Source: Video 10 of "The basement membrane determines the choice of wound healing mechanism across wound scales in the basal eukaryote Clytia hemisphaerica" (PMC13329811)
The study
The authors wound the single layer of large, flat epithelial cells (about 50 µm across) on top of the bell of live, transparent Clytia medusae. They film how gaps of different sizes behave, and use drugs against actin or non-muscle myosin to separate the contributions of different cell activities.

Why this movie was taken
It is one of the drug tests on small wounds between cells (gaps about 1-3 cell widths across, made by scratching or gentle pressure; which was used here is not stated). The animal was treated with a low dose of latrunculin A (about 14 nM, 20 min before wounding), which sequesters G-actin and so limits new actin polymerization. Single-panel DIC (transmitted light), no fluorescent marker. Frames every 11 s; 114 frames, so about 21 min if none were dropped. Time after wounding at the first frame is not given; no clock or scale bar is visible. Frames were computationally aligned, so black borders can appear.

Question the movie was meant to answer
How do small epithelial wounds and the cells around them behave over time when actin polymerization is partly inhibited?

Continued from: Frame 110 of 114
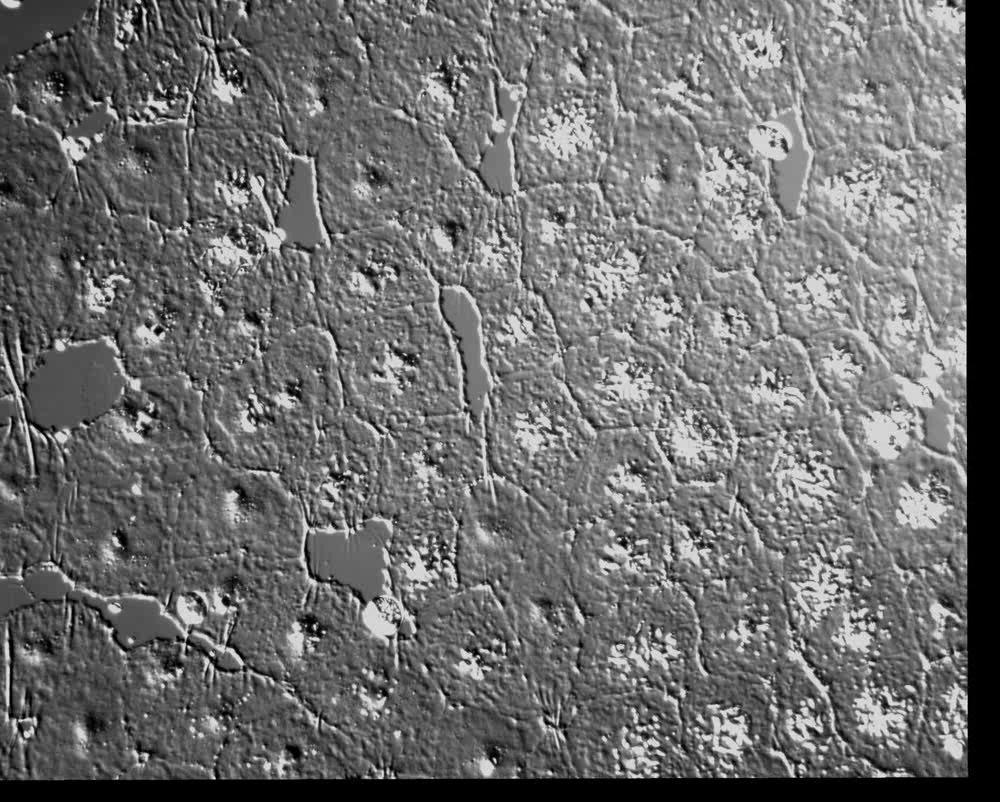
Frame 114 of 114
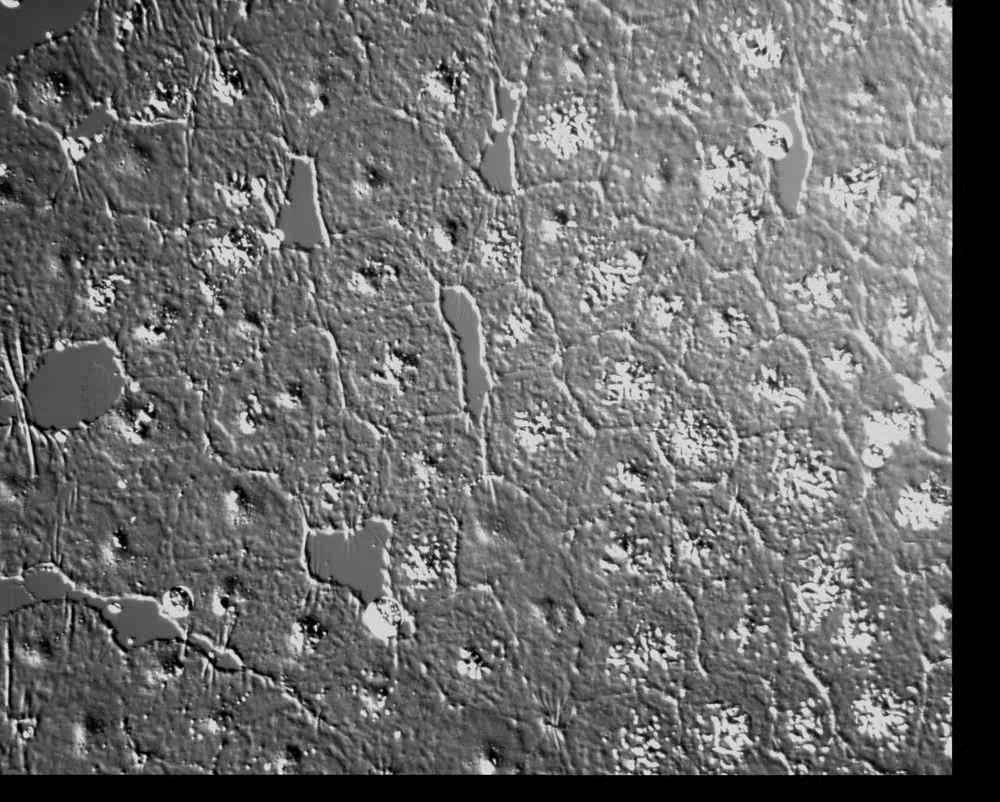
The epithelium makes little measurable headway over these last 44 s. The bottom wound stays puckered, with creases still radiating from one point. This fits sustained local tension, though lasting mesoglea buckling would look the same and a seal cannot be confirmed. The upper-left gap keeps its broad base, the lower-left pockets remain open, and the large left, central and L-shaped gaps hold their outlines without resolved lamellipodia.

The rounded body from the right-hand gap slides farther off the neighbouring cell's granule cluster, while one near the lower-left neck moves in a different direction and the one at the L-shaped arm stays put. A single uniform fluid drift therefore no longer explains the debris; local flow or sticking probably contributes.

Across about 21 min, the gaps that can be followed lost about two thirds of their bare floor, faster early than late. Two small ones puckered to a point or line, while the wider ones shrank but stayed open and the cells stayed joined. This suggests that with limited G-actin the margins still advance or contract, but without the broad lamellipodia seen in earlier work and without finishing closure of wide gaps. This movie has no untreated comparison.

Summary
The exumbrellar epithelium is a thin, cohesive sheet over deformable mesoglea. In untreated Clytia its margins close most gaps by broad lamellipodia, and the new seams then contract through myosin II (PMC5735930). Here, with G-actin limited, the cells stayed joined and the gaps that can be followed shrank by about two thirds over 21 min, with roughly half of that loss in the first 6 min. By about 6 min margins had lost angular corners and the lower-left gap's tail had narrowed to a channel. The sheet also shortened along one axis, by up to about 7% near 10-11 min, as parallel creases crossed several gaps, so some narrowing was passive. The upper-left gap shows this: slim at about 12-14 min with floor folded into a crease, it regained its broad base by about 17 min. Other gaps kept shrinking as the sheet relaxed to about 3% shortening, so their margins gained real ground. The bottom gap became a pucker with radiating creases by about 20 min, and a small wound near the top left also puckered. The large left, central, L-shaped, upper and right-hand gaps stayed open.

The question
Mostly answered. With actin polymerization partly inhibited, small wounds round up and shrink without resolved lamellipodia. The smallest appear to pucker shut, while wider ones remain open for at least 21 min. Frames 1, 34 and 114 show the rounding and shrinkage; frames 75 and 114 show the bottom gap going from a remnant to a pucker. For comparison, in the study's untreated small-wound movie broad lamellipodia are obvious from the start and a larger gap closes within about 15 min. In its cytochalasin B movie, margins round up but the gap stays open throughout. This fits impaired crawling with surviving cohesion and probably some contraction. The exact slowing cannot be given, because wounding times and gap sizes differ. DIC cannot show actin, myosin or sealed junctions, and creases can hide matrix.

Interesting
1. Creases converge on the bottom wound and near the top-left wounds (frame 114). Cells may pull the matrix inward while contracting, as at closing seams in untreated animals. Moderately sure of local tension, less of its source. Test: label myosin and track beads in the mesoglea, with and without a myosin inhibitor, then cut the margin by laser.

2. Cells flanking the central gap approach each other early by nearly as much as it narrows, then move partly apart again without the gap reopening (frames 1, 50, 95). Closure may first draw cells together and later be held by slow advance or spreading over matrix. Fairly sure of the sequence; folding could contribute. Test: membrane-labelled 3D imaging to measure cell area and hidden matrix.

3. Parallel creases and a several-per-cent shortening of the sheet build and fade over minutes (frames 50, 75, 95). Exumbrellar cells are described as non-contractile (PMC5735930), so bell-muscle tone or mounting pressure could strain the mesoglea, but the wounded sheet itself might also pull; I cannot tell which. Test: compare unwounded, muscle-relaxed and untreated animals under the same mounting, and measure whether strain alters closure.

